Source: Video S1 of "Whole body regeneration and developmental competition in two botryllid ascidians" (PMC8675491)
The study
The authors compare how two colonial marine chordates, Botryllus schlosseri and Botrylloides diegensis, respond when bodies are surgically removed and blood vessels are left behind. The animals were collected at Santa Barbara, California, and raised on glass slides.

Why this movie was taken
It is the reference for normal asexual budding (blastogenesis) in B. schlosseri; the caption mentions no surgery or treatment. Filming starts at stage A of the budding cycle. The feeding adult bodies are called zooids and are arranged in star-shaped groups called systems; younger generations are called primary and secondary buds. All share one blood vasculature, whose oval closed vessel ends, ampullae, are concentrated at the colony edge. Everything lies in a transparent tunic. No fluorescent marker is mentioned; the view appears to be darkfield, with natural colour. Single panel, stereomicroscope. The methods give one image every 5 min at 19 °C in circulating filtered seawater. The printed clock appears to be hours:minutes, 00:00 to 172:55. No scale bar is visible.

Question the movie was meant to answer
How do the zooids, buds and vessels of a colony change over about a week of asexual budding?

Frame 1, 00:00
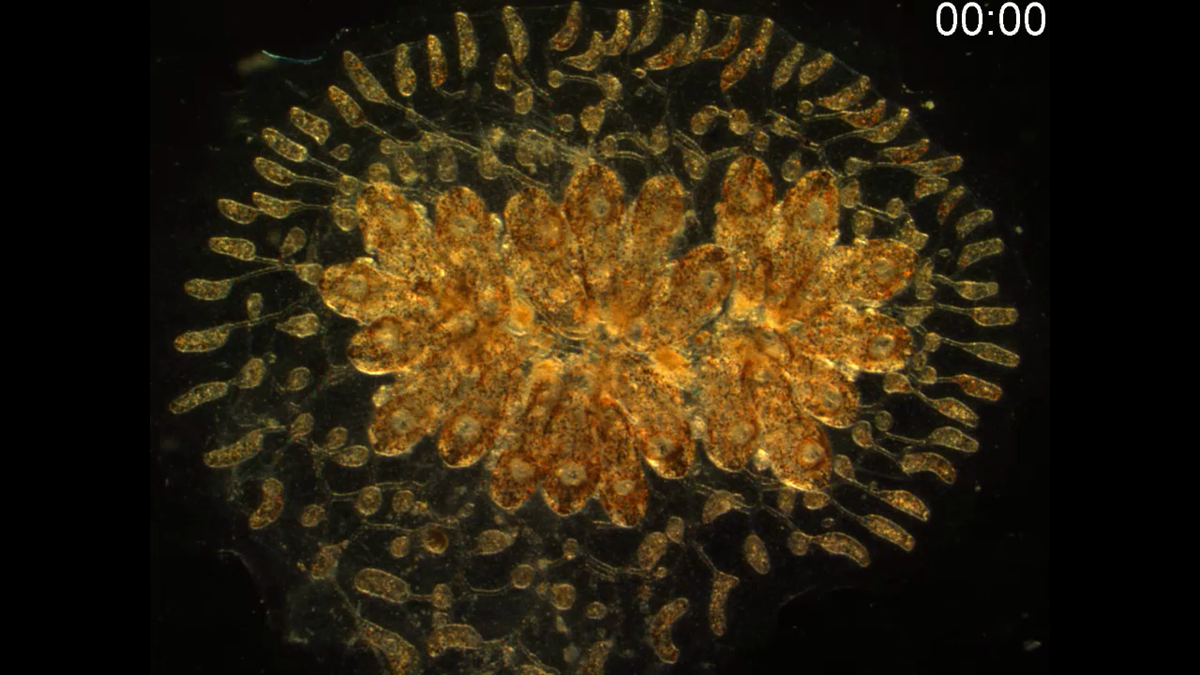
This colony is a set of genetically identical bodies living on one circulation. About twenty adult zooids do the feeding: each draws water in through an oral siphon, seen as a pale ring near its outer end, filters it through a pharyngeal basket, and discharges into a cloacal chamber shared at the centre of its system. Here the zooids radiate around what look like two or three crowded centres. Fine vessels run from them through the clear tunic to ampullae, the stalked, blunt sacs fringing the colony and scattered inside it. The speckles in zooids and ampullae are probably pigment cells, many of them blood-borne. In this species, zooid hearts drive blood with periodic reversals, and contractile ampullae assist.

Each adult normally carries primary buds on its body wall, and these carry secondary buds. At about 19 °C a generation feeds for roughly a week, then all adults regress together and primary buds replace them (PMC4006837). The untreated colony is filmed to follow that handover and the vessels' part in it.

At stage A the adults have recently taken over. The zooids are plump, with distinct siphons and no sign of regression, consistent with a feeding generation. Most buds are hidden against or beneath the pigmented adults, but a few zooids carry a small, pale, bright-edged knob on the flank. These knobs sit directly on the body wall without an ampulla's stalk, so they are probably young primary buds.

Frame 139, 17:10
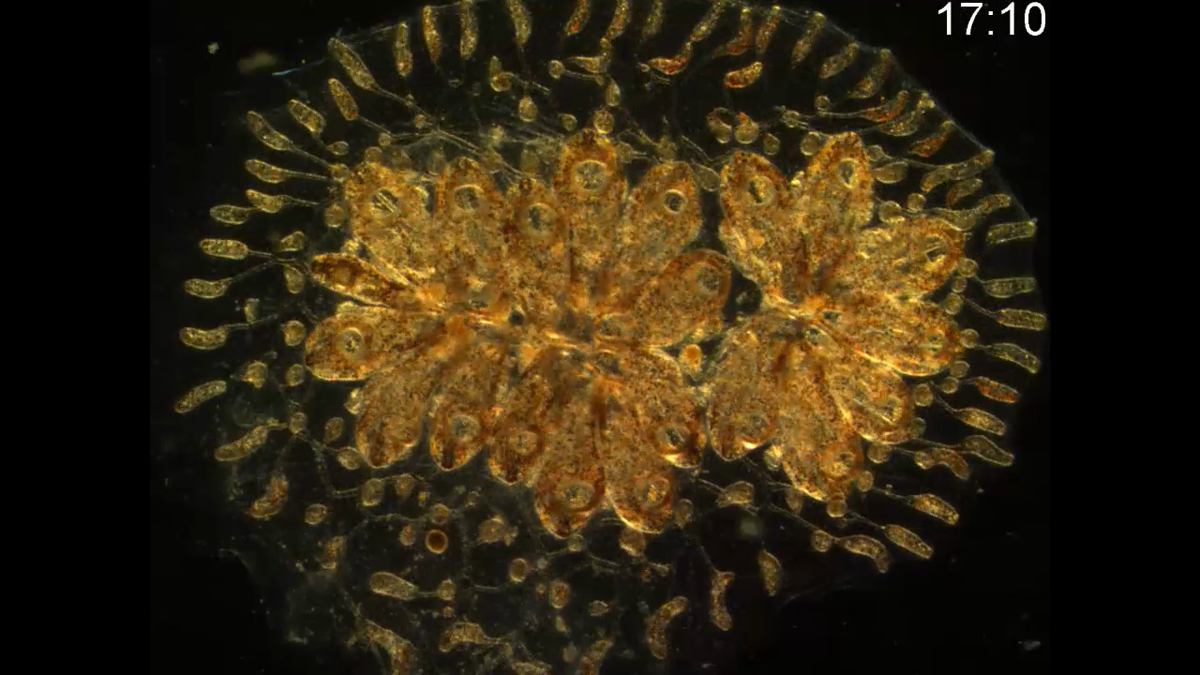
The new adults are still settling in: over these 17 hours the zooids grow, open up for feeding and sort themselves into systems. Their bodies lengthen and broaden, their pigment spreads thinner, and many oral siphons that began as hazy discs now show a dark opening inside a clear rim. Growth is probably driven by filling of the pharyngeal basket and stretching of the body wall as water flow increases. The zooids also draw apart into two systems, a large elongated one and a compact one, with clear tunic between them. This resolves the earlier count of two or three centres.

The bright masses between zooid bases shrink to a few small bodies, most clearly a rounded one between the two systems; they are probably last remnants of the previous adults being resorbed, though their origin is not shown. Beside the smaller system, the ampullae shift outward with its zooids, suggesting the colony edge is advancing there. One zooid at the outer end of the large system narrows and darkens steadily from about 14:30. Its neighbour contracted near 12 h and had refilled by 13:00, so a change lasting nearly three hours is long for an ordinary contraction and may mean this zooid is failing.

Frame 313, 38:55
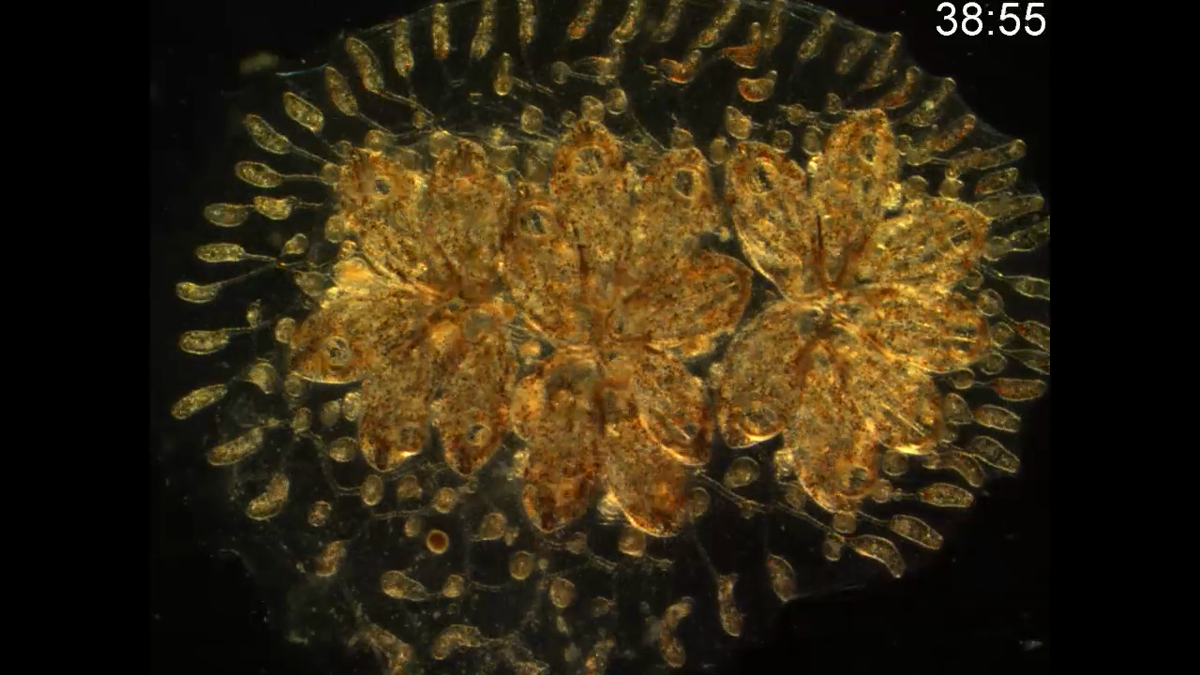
The colony keeps enlarging its feeding bodies, but it also loses two of them. The narrowed zooid at the outer end of the large system never refills: by about 24 h it is a small bright mass. A second zooid, on the same system's lower flank, darkens and narrows from about 22 h and shrinks to a similar remnant by about 35 h. Both are probably regressing early, with phagocytes clearing dying tissue as at takeover; why these two failed is not shown. Another zooid that darkened near 21 h re-expanded within about 20 minutes, so darkening alone does not mean death.

Survivors spread into the freed space, and the large system now looks like two groups around separate centres, making three systems. In the compact system, zooids lengthen and pale pharyngeal bars show more clearly through the thinned wall, while nearby ampullae move outward. The rounded remnant between systems fades to a trace, consistent with nearly completed resorption, though two others between the large system's zooid bases persist. Pale, stalkless knobs on several zooid flanks, probably primary buds, enlarge only slightly, so most visible growth is still in the adults.

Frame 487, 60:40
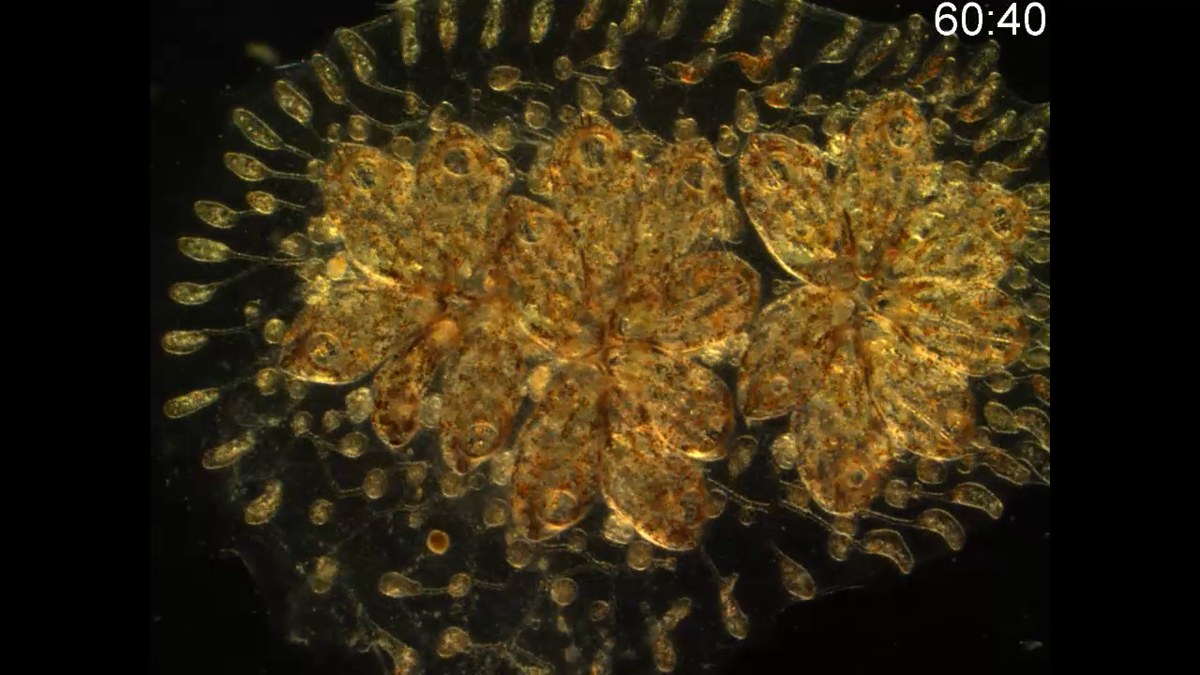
The colony is in its steady feeding phase: growth continues, but more slowly, and the three systems have become distinct rosettes. Surviving zooids broaden, and their walls look thinner and their pigment more scattered, with open siphons at their outer ends and pharyngeal bars showing best in the compact system. That system moves outward as a unit, with its nearby ampullae, and the ampullae on the opposite flank also shift outward. The zooids and vessel ends are therefore probably advancing together as the tunic expands, not just being pushed apart.

The two early-regressing zooids continue to be cleared: the outer remnant shrinks from a bright mass to a small rounded body, and the lower one persists as a compact pale body, consistent with gradual resorption. Between about 53 and 60 h, one neighbour in the same system loses its clear siphon, then darkens and narrows sharply. It may be a third early regression, but a contraction is possible, since another darkened zooid recovered. The other adults stay plump, so takeover has not begun. Pale, stalkless bodies on the zooid flanks, including one on each side of the narrowing zooid, have enlarged since the start and look lobed. They are probably primary buds, and those beside the narrowing zooid are not shrinking with it.

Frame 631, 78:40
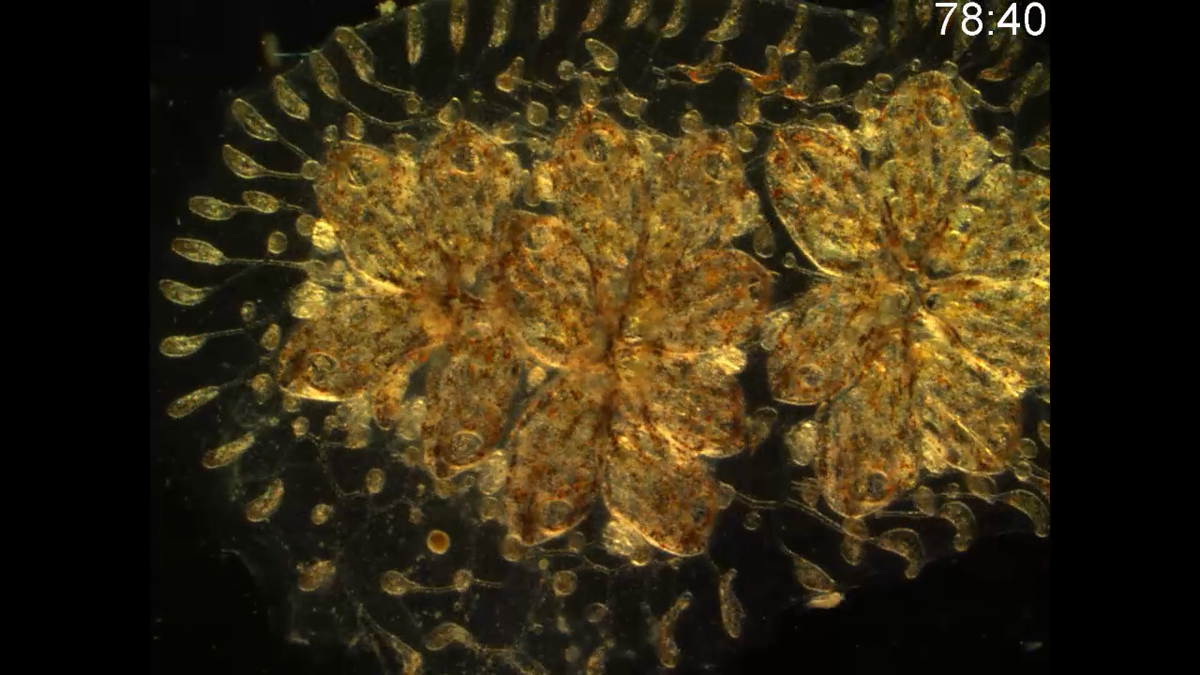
The colony has lost a third adult early: the narrowed zooid in the outer system did not recover. It thins to a strip by about 67 h, with pigment packed at its inner end, and by 78:40 it is a pale strip with a small dark tip. That gradual, one-way loss argues against contraction, and fits regression with phagocytes clearing the debris, although no cells are resolved. The older outer remnant can hardly be picked out, and the lower one is smaller, so clearance continues. The other adults sometimes close siphons and darken together, as near 69 and 73:30, but reopen within about 20 minutes. Brief synchronous siphon closures are known among sister zooids (PMC9720745), so this is muscle action, not takeover.

Pale, lobed bodies on the zooid flanks are now larger and clearer, especially beside the compact system and the outer system. They are probably primary buds building organs on supplies from the shared blood. The buds flanking the lost zooid survive and enlarge, including one that has sat on its flank since the start, so a bud this old can outlive its parent. The compact system keeps moving outward with its ampullae, widening the tunic gap and exposing small vessel ends there.

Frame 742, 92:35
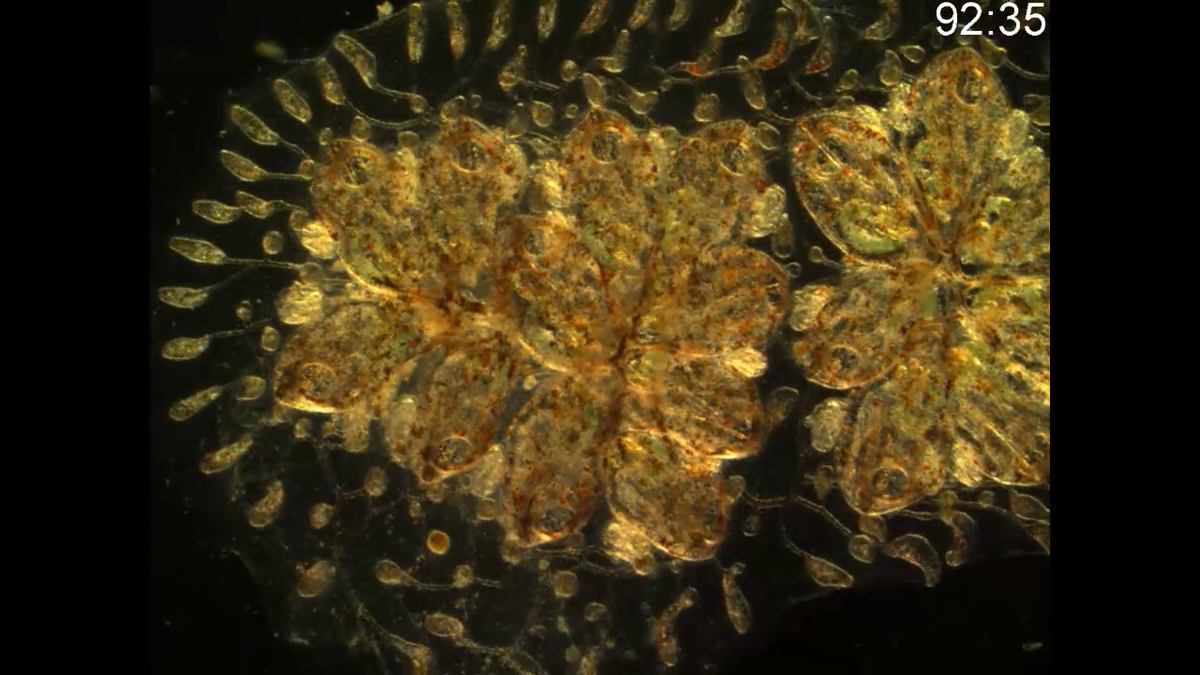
The colony is still feeding while it builds its replacements. The pale, lobed bodies on the zooid flanks become larger and more distinct, notably at the outer system's marginal flank and where the middle system faces the tunic gap. Those beside the compact system travel outward with the neighbouring zooids, which strengthens their identification as primary buds attached to parent body walls. Their lobes probably reflect the folding of the young pharynx, gut and side chambers, though no organ can be resolved.

The surviving adults stay plump, and I see no clear new loss. The third lost zooid dwindles to a thin pale wisp while the buds on either side of it lengthen, so their growth no longer depends on a living neighbour there. In the compact system, a curved, tinted body grows more conspicuous near the zooid bases. It is probably the stomach and gut loop, placed opposite the oral siphon and showing through a thinner wall; more food inside could also account for it.

The compact system keeps moving away, widening the gap, while ampullae at the opposite end of the colony barely shift. Expansion is therefore now uneven, weakening my earlier picture of advance on both flanks.

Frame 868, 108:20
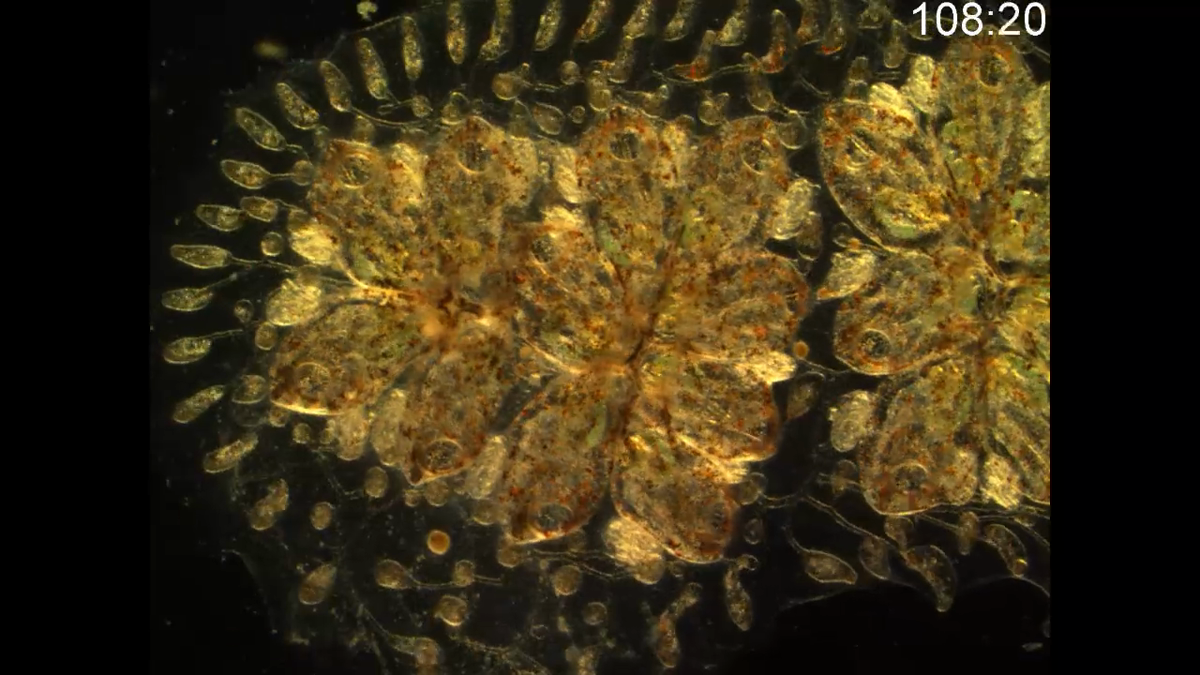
The colony is now putting its growth mostly into the next generation, while the adults stay plump with open siphons and show no sign of takeover. The primary buds enlarge and stand farther out from their parents. In the compact system, lobed buds between two outer zooids become much more prominent, and the bud facing the tunic gap lengthens and tilts outward, consistent with growth of its pharynx and body wall. A small, round pigmented body passes against this bud's tip as the bud moves by, so the bud only seems to darken there. Hearts and siphons cannot be resolved in the buds.

The ampullae at the far end hardly move, but zooids are displaced progressively more toward the compact system, which travels farthest. The colony is therefore stretching throughout, not only at the gap, probably as bodies and tunic both expand. As the compact system withdraws, a few small, round pigmented bodies are uncovered in and beside the gap, either vessel ends or remnants packed with pigment cells.

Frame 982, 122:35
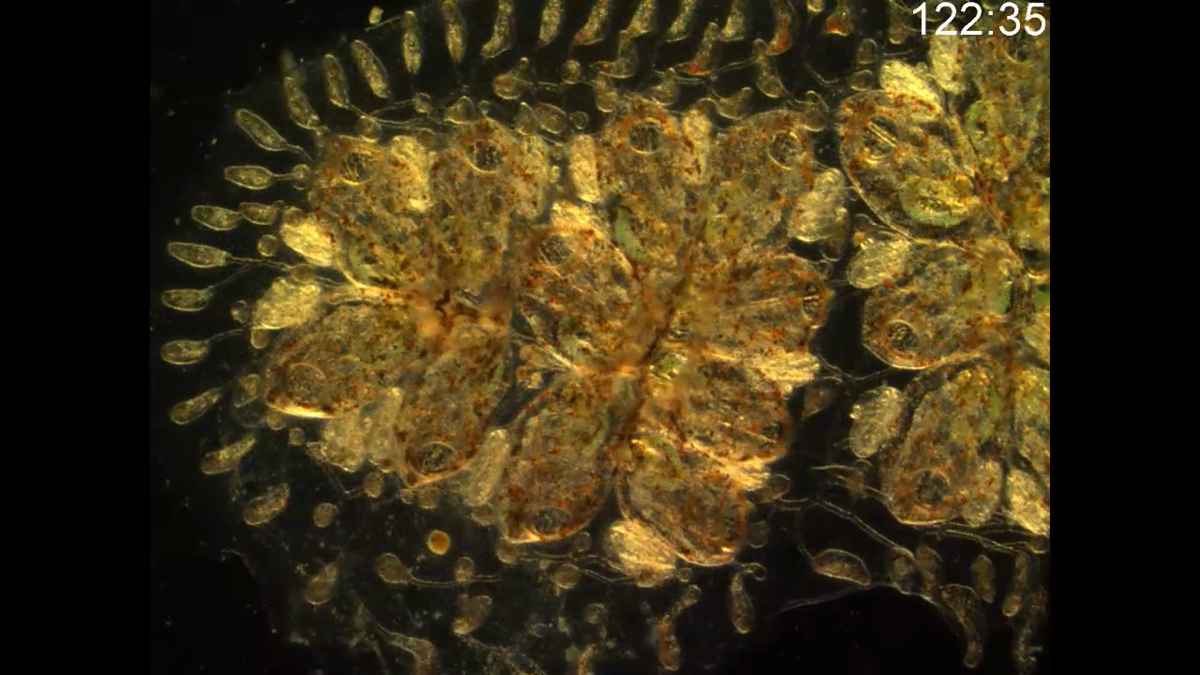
The colony is still feeding while its primary buds fill out; takeover has not begun. The adults stay plump, with open siphons and no clear new loss. Buds broaden and stand farther out beside the outer system and compact system, consistent with pharynx and body-wall growth, though no heart or siphon can be resolved.

The third generation is now showing. On a compact-system bud that faces the gap, a tiny pair of bright-edged knobs sits on the outer flank by about 118 h and grows slightly. It resembles the young primary buds seen on adults at the start and travels with its bud, so it is probably a secondary bud.

The small pigmented body that lay against the compact system's bud stays beside the middle system's zooid as that bud moves away, so it is separate, probably a vessel end or remnant. The round body left in the gap lasts until about 118 h and then cannot be found. The advancing zooid may have covered it, or it may have been resorbed.

The far-end ampullae remain nearly fixed, while the middle system's gap-facing zooids move almost as far as the compact system. Much of the stretching is therefore now within the large group, where clear tunic also opens around its central zooid.

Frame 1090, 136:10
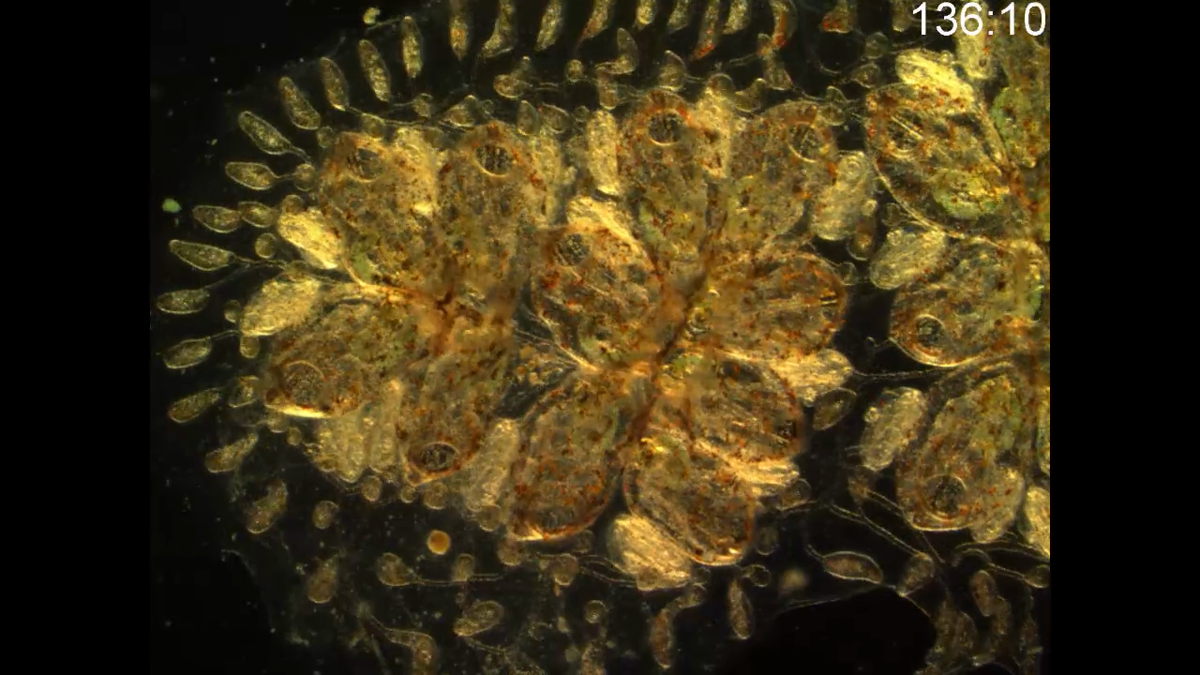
The colony is still in its feeding phase, with takeover not yet begun, while the primary buds continue to lengthen and push away from their parents. The clearest growth is in the outer system, where a bud extends toward the marginal ampullae although its parent barely moves. The bud facing the tunic gap also lengthens, and a small ring now shows at its outer end. This may be a developing oral siphon, but I see no opening or sign of feeding. The adults stay plump and none is clearly lost; siphon rims vary, but without the lasting narrowing that preceded the early losses.

Stretching continues unevenly. The compact system moves farthest, the upper zooids of the middle system follow closely, and the lower ones move much less. Vessels still span the widening gap, keeping the systems linked. Beside the gap-facing bud, a small pigmented body lengthens into a sac, probably an ampulla extending or filling with blood and pigment cells, although the retreating zooids also expose it.

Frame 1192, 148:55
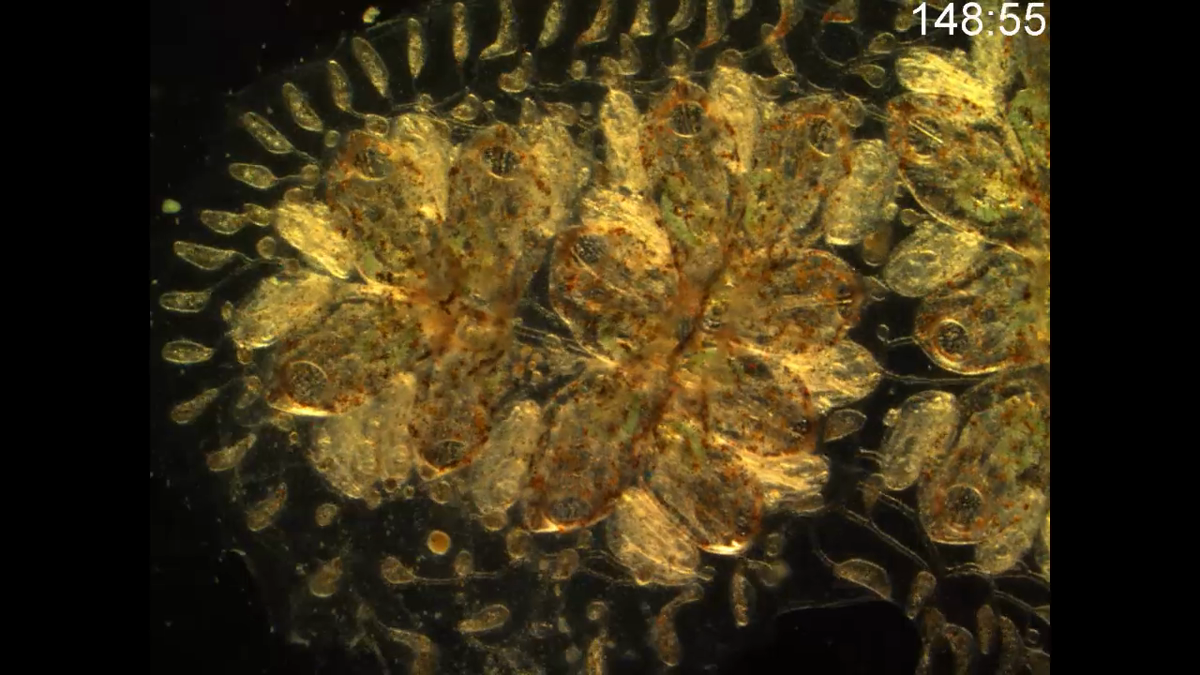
The colony is at the late end of its feeding phase, with primary buds approaching the size of small zooids while the adults hold or slightly lose ground. In the outer system the bud reaching toward the marginal ampullae advances again, yet several adult siphons stay put or draw slightly inward. Lower adults in the middle system also pull in a little as the bud between them extends. That could be an early loss of volume before regression, but siphons remain open and no adult collapses, so takeover has not begun.

The ring on the middle system's gap-facing bud becomes crisper, and a similar ring shows on a bud across the gap in the compact system. Both are probably developing oral siphons, still without evidence of water flow. Several buds along the gap also carry small, pale, lobed knobs on their flanks, probably secondary buds, so three generations can be seen at once.

The compact system and the middle system's upper zooids keep moving away, opening clear tunic between the outer and middle systems. A vessel still spans the main gap, and a fine hooked vessel end is exposed beside it.

